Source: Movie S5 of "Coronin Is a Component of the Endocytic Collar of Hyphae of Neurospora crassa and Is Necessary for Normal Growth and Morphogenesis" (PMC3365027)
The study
The authors ask what coronin, an actin-binding protein, does in growing fungal hyphae. They tag it with fluorescent proteins to see where it lies, and compare a strain lacking the coronin gene (Δcrn-1) with wild type for hyphal growth and shape, uptake of membrane dye, and the Spitzenkörper. The Spitzenkörper is a body at the hyphal tip thought to act as a supply centre for the secretory vesicles that build new wall and membrane.

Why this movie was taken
It is part of the description of the Spitzenkörper in the mutant; a companion movie shows wild type. Living Δcrn-1 hyphae are stained with FM4-64 (red), a dye that labels the plasma membrane and, once taken up, internal membranes and the Spitzenkörper. Single red channel, laser scanning confocal microscope, one panel. The paper gives scan intervals of 0.5 to 4.5 s for its time-lapses; the interval for this movie and the scale are not stated, and no clock or scale bar is visible in the frames supplied.

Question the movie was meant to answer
How does the Spitzenkörper behave over time in hyphae without coronin, and how does this relate to the shape and direction of tip growth?

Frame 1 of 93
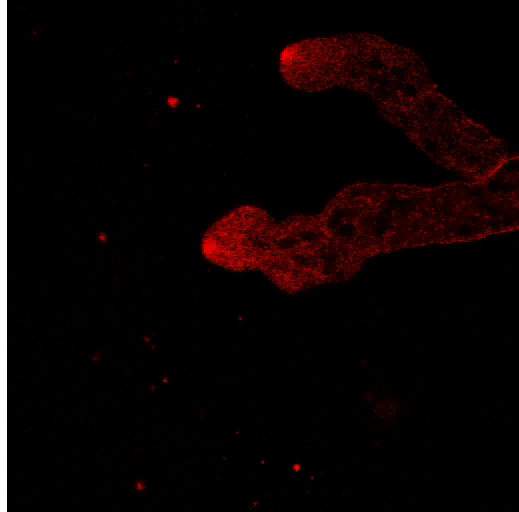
Two living Δcrn-1 hyphae are filmed at their tips, where a Neurospora cell does nearly all its growing. In fungal hyphae generally, microtubules and actin deliver secretory vesicles to the Spitzenkörper, which passes them to the apical membrane. Fusion there adds membrane and wall-building enzymes, and turgor pushes the still-soft wall outward. A Spitzenkörper held steadily on the axis gives a straight, even tube, and when it shifts, growth turns. Coronin helps organise actin, including the actin patches linked to endocytosis, so the movie asks whether the Spitzenkörper can stay put without it.

At this moment both tips have a Spitzenkörper, seen as a dense FM4-64 accumulation against the apical membrane. Dye within the cytoplasm shows that some uptake occurs without coronin, though one frame says nothing about its rate. The lower tip's Spitzenkörper lies near the front of a swollen apex, while the upper one sits to one side of its dome, which would predict a turn toward that side. Behind them, unstained gaps are probably nuclei or vacuoles. The lower hypha carries bulges and constrictions and the upper one is bent, a record of uneven earlier growth, probably from a Spitzenkörper that wandered or weakened repeatedly.

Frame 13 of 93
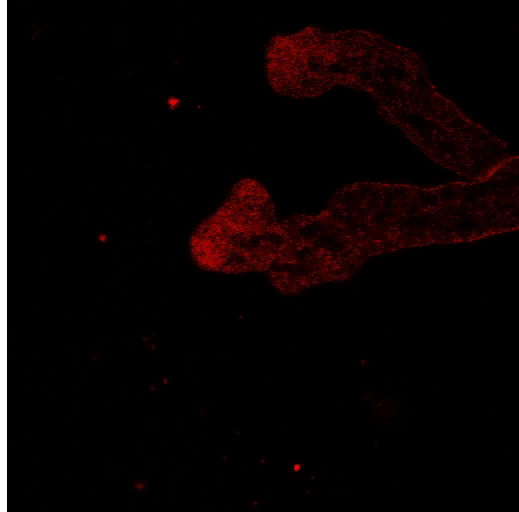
Both apices are losing tight focus of secretion, so growth spreads over the surface instead of extending a single tube. In the upper hypha the Spitzenkörper fades within the first few frames and the dye becomes diffuse. The apex then advances slightly but mostly widens and flattens, with a small bulge on its flank by the end. My predicted turn did not happen, probably because the Spitzenkörper dispersed before it could steer.

The lower hypha is splitting its growth. Its Spitzenkörper slips toward the flank opposite the side shoulder and loosens into a broad patch, while that shoulder extends steadily into a lobe, more than twice as far as the front advances. The lobe has dye-rich cytoplasm but no compact Spitzenkörper, so vesicles are probably fusing there without one, although one could lie outside the focal plane. Without coronin, disordered apical actin may fail to hold vesicles together. The whole field also dims, partly in one sudden step that looks like a detector change, but the dye at the tips falls relative to the cytoplasm behind and the shapes change, so growth really was redistributed.

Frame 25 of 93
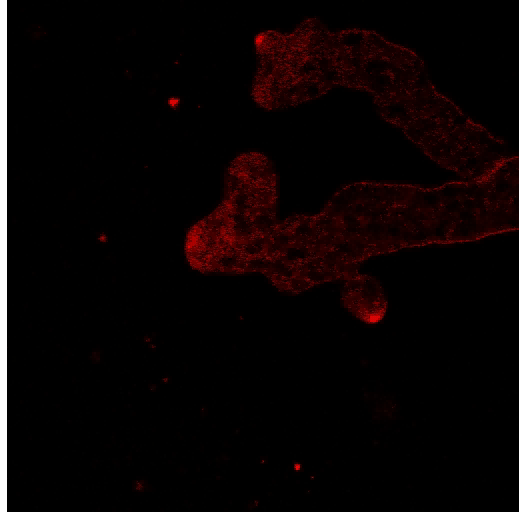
The mutant is now reassembling Spitzenkörper at new sites, so coronin seems less necessary for building one than for keeping it in place. In the upper hypha, the widened apex has no focus at first. FM4-64 then gathers into a compact spot at one corner and, about two frames later, at the other, which briefly becomes just as bright; both corners push ahead of the membrane between them. The second spot has dispersed by the end while the first strengthens. Wild-type Neurospora dividing its apex also loses its Spitzenkörper and then nucleates two in succession [PMC6613077], so growth is probably splitting into two competing sites here. The bulge on this hypha's flank also keeps growing outward.

The lower hypha's loosened patch disperses further, then partly regathers as a crescent under the front membrane, which barely advances. Its side lobe lengthens about five times as far as the front, still without a lasting compact Spitzenkörper, and unstained organelles now enter it, probably carried by cytoplasmic flow.

A new branch also appears behind this apex, first as an isolated disc, then with a Spitzenkörper at its far end. It probably arose outside the focal plane and grew into view, so its time of origin is unknown.

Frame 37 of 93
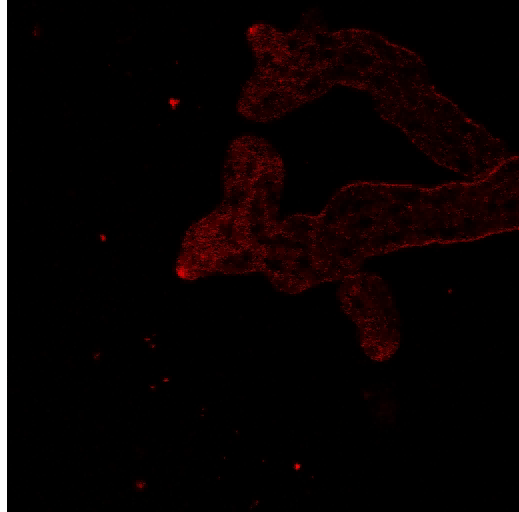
The lower hypha restores a single growth focus, but off axis, so its apex turns. A compact FM4-64 spot appears at the corner away from the side lobe while the old frontal crescent is still visible. The crescent then fades as the spot strengthens, so vesicles probably gathered at a new site rather than the whole patch sliding there. The blunt front is then drawn into a pointed tip beneath the spot, and its advance quickens several-fold at the end.

The new branch does the opposite: its Spitzenkörper shrinks and disperses about midway, yet elongation continues without slowing, although a move out of focus could also hide it. The side lobe, still without a focus, lengthens more slowly and swells at its end. The upper hypha's corners separate into a fork. The one with the spot, which weakens and returns, stays narrow, while the unfocused one is broader and advances at least as far. The bulge on this hypha's flank lengthens and dims, so it is probably rising out of the focal plane.

Secretion therefore seems able to continue without a visible Spitzenkörper; the focus sets how narrowly and in which direction the wall expands, and may also speed it, as at the lower front.

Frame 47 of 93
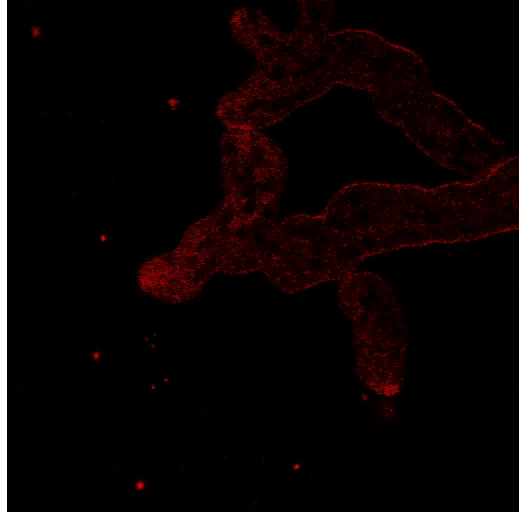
The Spitzenkörper keeps forming and falling apart, each tip on its own schedule, and tip width tends to follow. In the lower hypha the FM4-64 focus first strengthens and leads the pointed tip forward. It then loosens and is diffuse by the end, while the tip rounds into a bulb. Without a compact focus, secretion probably spreads over the whole dome, which turgor inflates.

The upper hypha's broad, unfocused fork arm acquires a compact Spitzenkörper and extends a narrower tip before losing it. The other arm's focus strengthens, then fades too. A slight focal shift could contribute, but the new branch's focus reappears and intensifies as an off-axis cap over the same period, so control is probably local.

The side lobe barely lengthens before meeting the fork arm, where their facing membranes flatten together. Nothing shows that they fuse. The bulge that has been growing on the upper hypha's outer flank since the first interval is now a branch: it quickly reaches the edge of the field, staying dim because it lies partly outside the focal plane. A third site is thus growing on this hypha beside the two fork arms.

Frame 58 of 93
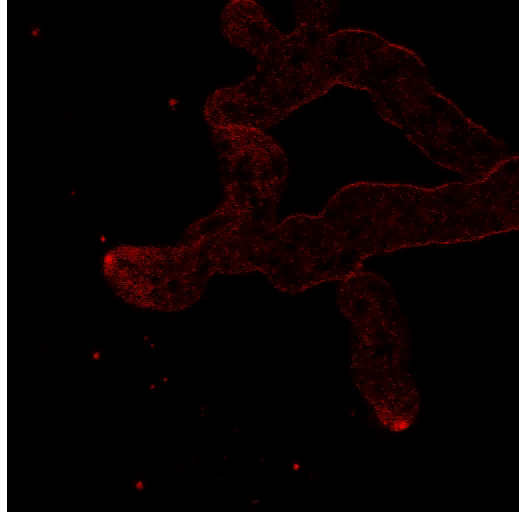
The lower hypha rebuilds its Spitzenkörper inside the swollen bulb, but again off axis, so its growth turns once more. FM4-64 starts out diffuse, gathers at the front of the dome, then shifts toward the flank facing the upper hypha and tightens into a spot. The apex advances and veers that way, yet the bulb also keeps widening. A looser dye-rich zone persists toward the opposite flank, so some secretion is probably still spread over the dome while the focus recovers.

The new branch is the steadiest: its cap persists and condenses at the end, and the branch elongates as a fairly even tube, drifting slightly sideways. Coronin loss therefore does not rule out sustained polarity.

The fork arm touching the side lobe briefly regains a weak focus, loses it and rounds up while creeping forward. The other arm swells without one. The lobe and arm stay pressed together, and their boundary remains stained apart from a brief weakening, so nothing points to fusion.

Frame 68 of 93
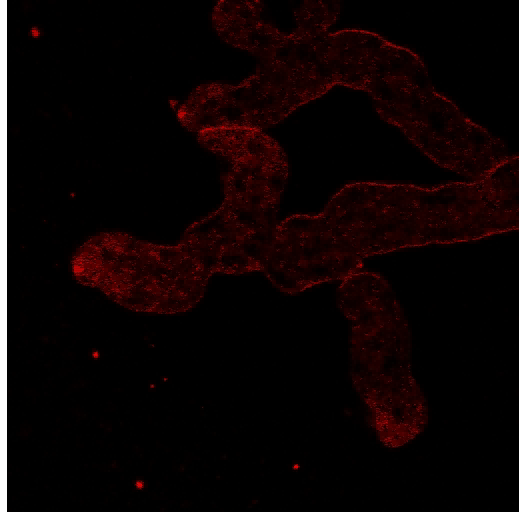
The tips trade states again: the fork arm regains a Spitzenkörper as the new branch loses its own. In the fork arm a compact FM4-64 spot forms early and persists, while the rounded end advances into a narrower tip that edges toward the side lobe. The arm's opposite flank also bulges, so secretion is probably not fully confined to the focus.

The lower hypha's Spitzenkörper moves from the flank facing the upper hypha toward the middle of the front, then broadens. A narrower tip emerges from the bulb beneath it, yet the flank it left swells into a shoulder, probably where softened wall was still yielding or receiving vesicles.

The new branch, which I called steadiest, disperses its cap, refocuses briefly, then disperses again. It keeps elongating but swells on one side. The lobe creeps sideways along the fork arm. Their boundary stays stained and sharpens a little late on, which weakens any case for fusion.

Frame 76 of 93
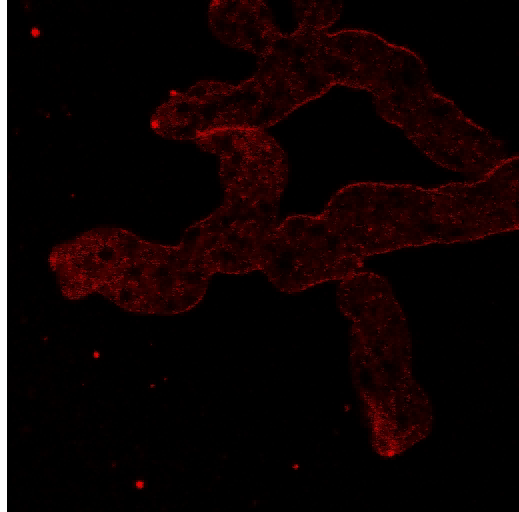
Spitzenkörper stability again matches tip form, now most clearly in the fork arm. Its compact FM4-64 spot stays at the apex throughout, and the arm extends a narrow tip past the side lobe, advancing slightly more than the lower hypha's front. A second bright spot that ends up on the arm's flank is probably a dye particle outside the cell, pushed aside by the tip.

The lower hypha keeps its focus at first, yet the flank away from the upper hypha already begins to bulge. About midway the focus disperses across the dome, the bulge becomes a separate dye-rich lobe, and a small, weak focus then regathers at the front. Growth is thus splitting again. Because the bulge starts while the spot is still visible, losing the focus is probably not the only cause; some vesicles may already have been fusing beside it.

The new branch starts dispersed and elongates slowly, then regains a spot at its tip late in the interval. Dye-rich material trails along one flank toward it, possibly vesicles being gathered, while the opposite side swells slightly. The lobe and arm remain separated by a sharply stained boundary.

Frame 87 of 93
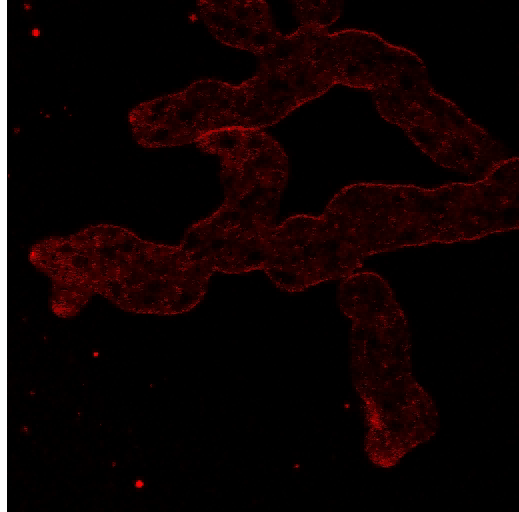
The lower hypha completes its split into two growing tips, each gathering its own secretory focus. The front and the flank lobe start as dye-rich swellings on one broad apex, then advance by similar amounts while the membrane between them lags as a notch. By the end FM4-64 is a compact spot at the front and a looser cap at the end of the lobe. Vesicle supply is therefore probably shared, with neither site capturing enough to suppress the other.

The fork arm goes the other way: its spot stays compact for most of the interval, then weakens without quite vanishing, and the narrow tip becomes blunt and advances more slowly than before. The bright body on its flank drifts away, confirming that it lay outside the cell.

The new branch's spot first tightens, then loosens into a wide cap as its end rounds and bulges toward the dye-rich flank. The opposite flank swells too, and the branch elongates only modestly. The side lobe barely changes, and unstained organelles now occupy its end, consistent with growth there having nearly stopped.

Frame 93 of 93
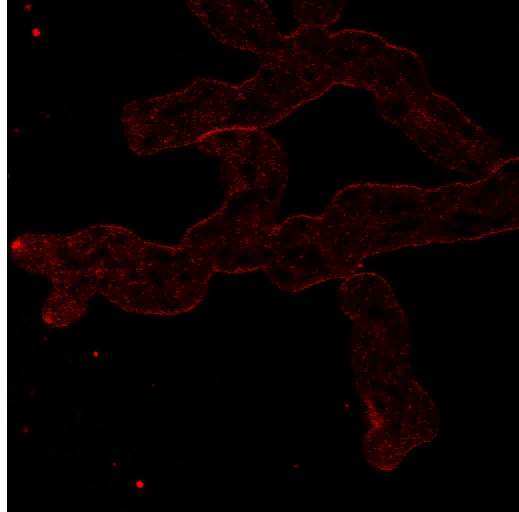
The lower hypha's two tips now differ in how well they hold a Spitzenkörper, and growth follows. At the front, the FM4-64 spot persists and strengthens, and a narrow tip extends fastest, veering toward the side where the spot sits. The lobe's cap condenses briefly, loosens, then regathers as a smaller spot on the flank facing the front. It still lengthens, somewhat less, so the front is probably capturing more vesicles without silencing its rival.

The fork arm's remaining weak spot disappears, and its end flattens and widens as it creeps forward. The new branch loses its apical cap and barely elongates. Its bright flank streak stays put beside a deepening indentation, so it is more likely membrane at a constriction than the gathering vesicles I suggested.

Across the movie, mutant tips repeatedly build Spitzenkörper but rarely keep them centred, which accompanies swelling, turning and splitting. This fits a role for coronin in stabilising them, probably through actin, though the cause needs the wild-type comparison.

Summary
Fungal tips grow where secretory vesicles fuse with the apical membrane and turgor stretches the new wall. The Spitzenkörper focuses that supply. No clock is shown; at 0.5 to 4.5 s per scan, 93 frames would span about 46 s to 7 min if every scan is included.

Both Δcrn-1 tips begin with a Spitzenkörper (frame 1). By frame 13 the upper one has dispersed and the lower one has loosened, so both apices spread, the lower sends out a side lobe and the upper a flank bulge that later becomes a branch. By frame 25 the upper apex is forking after a spot formed at each corner, one only briefly, and a new branch has come into view.

The lower hypha rebuilds an off-axis focus by frame 37, loses it as the tip swells (frame 47), regains it (frame 58), loses it again about frame 73, then splits into two tips (frames 76 to 93). The fork arm extends a narrow tip while its spot lasts (about frames 59 to 84), then blunts and slows. The new branch alternates between focused and diffuse, ending almost stalled without an apical cap.

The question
Without coronin, the Spitzenkörper still forms but is unstable: it shifts sideways, disperses and reappears, often at a new site. Tip shape usually follows. A compact spot accompanies narrow growth (fork arm, frame 76; lower front, frame 93), an off-axis spot accompanies turning (frames 37 and 58), and loss accompanies swelling or splitting (frames 13, 47, 76 to 87). The match is imperfect: the bulb widened while its focus returned, and the last split began while a spot was still visible.

The movie answers the descriptive question clearly and the link to shape partly. It shows correlation in a few tips in one optical plane, so focal shifts may hide a Spitzenkörper. In the wild-type companion movie the main tip keeps an apical spot in all 44 frames, close to its axis, and stays a fairly even tube while making a side branch. That supports a role for coronin, but wild-type Neurospora also loses its Spitzenkörper when it branches apically, then builds two [PMC6613077]. The mutant may therefore lose it abnormally often rather than in a new way. More hyphae with known intervals and gene complementation are needed.

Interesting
1. Tips elongate without a visible Spitzenkörper: the side lobe in frames 13 to 37 and the fork arm at the end. Vesicles may reach the membrane directly. The focus often goes with speed as well as narrowness: the fork arm advanced about three times faster per frame with its spot (frames 68 to 76) than after it faded (87 to 93). The new branch is an exception, not slowing as its spot first dispersed (frames 25 to 37). I am moderately sure. Fast z-stacks with tagged exocyst and chitin synthase would test this.

2. Tips gain and lose foci on different schedules, and the two lower tips both keep one at frame 93. Control may be local, with a shared vesicle supply divided between them. I am fairly sure of the asynchrony but unsure about competition. Disrupting one Spitzenkörper with a laser and measuring its neighbour's growth and dye would test it.

3. The side lobe nearly stops after touching the fork arm (about frame 43), and a stained boundary persists to frame 93. This could be mechanical blocking or contact without fusion; since the lobe was already slowing, contact may not be the cause. Confidence is low. Cytoplasmic GFP in one hypha would test for fusion, and growth against an inert barrier would test blocking.

